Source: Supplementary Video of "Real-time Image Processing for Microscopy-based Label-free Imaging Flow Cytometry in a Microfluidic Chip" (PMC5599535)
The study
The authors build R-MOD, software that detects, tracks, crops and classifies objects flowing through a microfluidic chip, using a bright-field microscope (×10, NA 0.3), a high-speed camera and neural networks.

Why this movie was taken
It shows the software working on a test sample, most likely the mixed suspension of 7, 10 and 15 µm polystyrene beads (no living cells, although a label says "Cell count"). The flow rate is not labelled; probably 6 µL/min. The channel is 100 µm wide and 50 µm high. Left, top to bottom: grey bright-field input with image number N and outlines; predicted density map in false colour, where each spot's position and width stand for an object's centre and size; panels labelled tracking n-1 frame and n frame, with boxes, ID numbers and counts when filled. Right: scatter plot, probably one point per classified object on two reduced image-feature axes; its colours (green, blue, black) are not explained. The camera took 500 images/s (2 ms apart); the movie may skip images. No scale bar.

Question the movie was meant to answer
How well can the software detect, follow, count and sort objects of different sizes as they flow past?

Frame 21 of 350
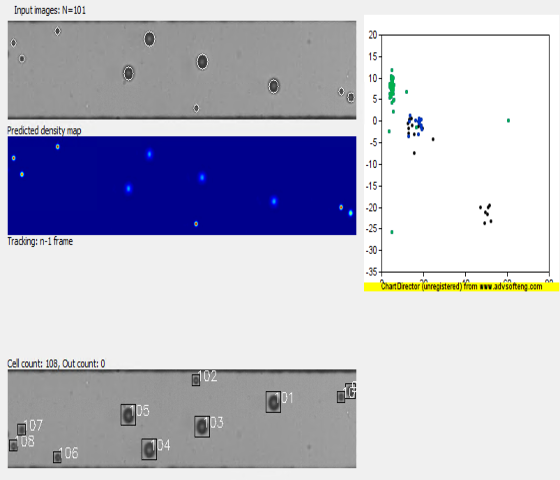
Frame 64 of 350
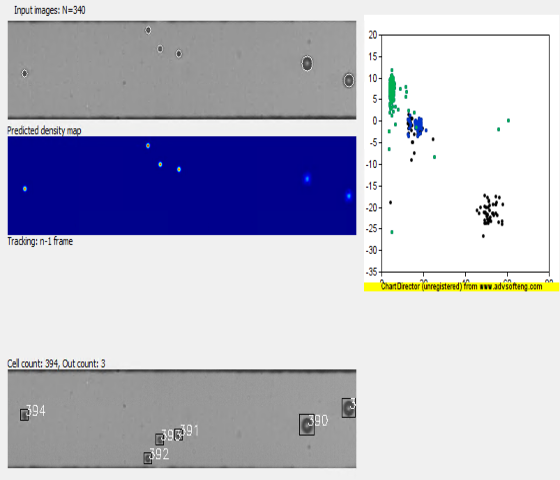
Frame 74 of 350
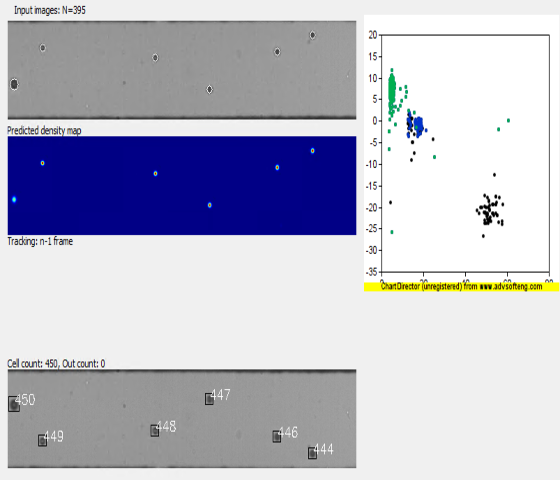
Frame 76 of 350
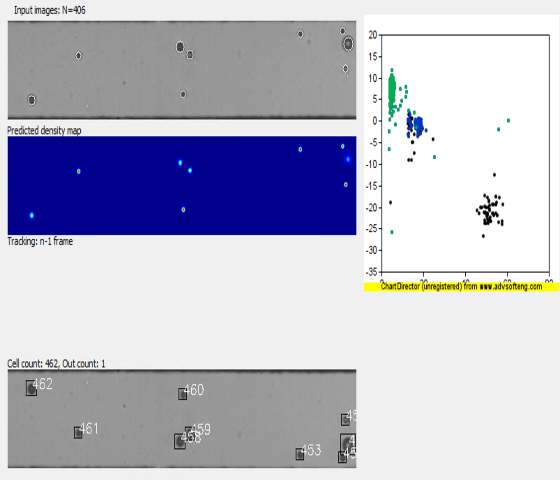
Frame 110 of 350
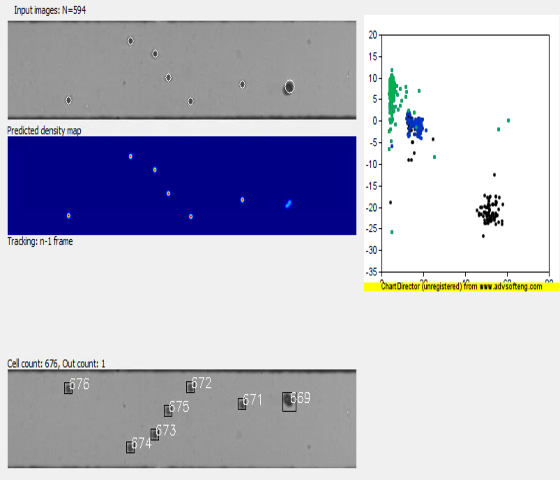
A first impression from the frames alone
Large beads near the side wall keep pace with large midline beads, suggesting size-selective drift toward floor or ceiling. Seen: between N=101 and 104, large bead 105 on the midline and large bead 104, roughly a fifth of the width from a side wall, both advance about 0.155 of the field per image and keep their spacing. Small bead 107, also near the midline, advances about 0.18. A profile set by side-wall distance alone should leave 104 clearly behind. Established: in a low rectangular channel, inertial lift tends to move larger particles toward positions off mid-depth, centred along the wide floor and ceiling; lift rises steeply with size, so small beads respond much less. Inference: midline large beads may already be partly shifted off mid-depth while 104 rides nearer mid-depth, so the chip is partly sorting by size. Settling and simple size lag are alternatives.

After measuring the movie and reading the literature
Larger beads seem to flow in two layers
In mid-channel, 25 of 28 tracked 15 µm beads and 23 of 33 tracked 10 µm beads moved within 5% of one common speed, against 26 of 65 of the 7 µm beads, and the larger beads came in two distinct appearances, which suggests, without a direct depth measurement, that the flow had moved them into layers above and below mid-depth.

Two tests decide this claim and cannot be run here: direct depth, and change with flow rate or distance from the inlet. One that could be run came out against it: side-wall 15 µm beads of intermediate appearance were not faster than the rest (3 vs 4 beads).

A bead in a shallow channel reports its depth through its speed: fastest midway between floor and ceiling, slower toward either. The first reader saw a large bead near a side wall keep pace with one on the midline, and suggested that large beads were being pushed off mid-depth.

The pair is real: 0.154 and 0.155 of the field per image. It is not the rule: of nine large side beads, four come within 6% of the midline speed and five lag by 12-18%. All sizes slow near the side walls by similar amounts.

The midline is more telling. There 25 of 28 tracked 15 µm beads and 23 of 33 tracked 10 µm beads lie within 5% of one speed, against 26 of 65 of the 7 µm beads. Chance matches (2-6 of the 65) do not explain it. The 15 µm contrast survives stricter image gaps; the 10 µm contrast does not (12 beads). Even 7 µm beads are narrower than an even spread through depth predicts, so sizes differ in degree.

Bead appearance gives an uncalibrated depth cue. Among 7 and 10 µm beads, those of intermediate brightness are fastest and both extremes slower. At the midline, 10 and 15 µm beads form two appearance groups; 7 µm is borderline. The groups move at nearly one speed, though the 15 µm groups differ by 2.5% (p=0.043). Two layers either side of mid-depth fit; a single settled layer does not. In 15 µm beads the cue itself shows no link with speed.

Near side walls the intermediate look is commoner: 8 of 17 against 7 of 58 for 15 µm. Bead 104 has it; 105 does not. But 7 µm beads show the shift too, without significant size dependence, and wall optics could cause it. So the explanation of the pair stays plausible, not shown.

Seen: speeds and appearances in these matched beads. Inferred: two layers. Untested: inertial lift as cause.

The paper reports none of this. I viewed Figs 1-4 and S1-S6; Fig. S1 appears to show the same image as N=101, and Fig. 3a shows 10 and 15 µm clusters in two lobes, uncommented. PMC8433405 mapped migration to top and bottom layers at Re 50. What is left as new is a partial case at low flow with three sizes mixed, and a warning that depth may split one size class.

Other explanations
1. Settling to the floor (6%): predicts one layer, or unequal, slow layers. For: the 15 µm bands differ by 2.5% (p=0.043). Against: two bands, nearly equal speed. May contribute.
2. Simple size lag (5%): against, midline 10 µm and 15 µm medians agree (0.155, 0.157) and three 10 µm beads run at about 0.189. It does not produce two appearances.
3. Blunt side-wall profile alone (5% for the midline result; about 35% for the 104/105 pair): small beads are also fast near 0.2 of the width, and all three size classes have overlapping or adjacent side/midline ratios. It cannot explain midline narrowing.
4. Side-wall optics, outlines or labels altering brightness (about 25% for the near-wall appearance change, which occurs in all sizes): not excluded. It cannot explain midline speed narrowing or the midline appearance-speed link.
5. Misread N or chance matches inflating 7 µm spread (5%): chance matches are 2-6 of 65 at the midline and tighter matching keeps the contrast. Three fast outliers are ID-confirmed.
6. Inlet exclusion or a viscoelastic carrier (under 5%): expected to leave or push beads at mid-depth, not in two layers (established knowledge; carrier not stated in the passages read).

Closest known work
PMC8433405 (opened by passages): nearest. Same: bright-field high-speed imaging of single beads in 2:1 rectangular channels, downstream speed used to infer depth, beads moving first to layers near the long top and bottom walls. Differs: Re 50, 18.7 µm beads in 50 x 25 µm channels, top and side views, full focusing. New here: an estimated Re near 1 (inference), three sizes mixed in one run, partial focusing, two bright-field appearances within a size class in a routine cytometer. PMC7918237 (not opened): square channels, Re 5-280. PMC6081444 (not opened): slip velocity in curved channels. Other hits are designed focusing devices, not opened.

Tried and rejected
Template reading of N failed (non-monotonic) and was replaced by eye. A theoretical 2:1 profile is steeper at the sides than the small-bead envelope, so no depth was computed. 'Side-wall large beads generally keep pace' rejected (4 of 9). A size-selective ring is not established: interaction z about 1.5. Appearance-speed link: not found in 15 µm; at the sides significant only for 7 µm (p=0.014; 10 µm p=0.17, 15 µm p=0.63). 7 vs 10 µm speed spread not significant at gaps up to 3.

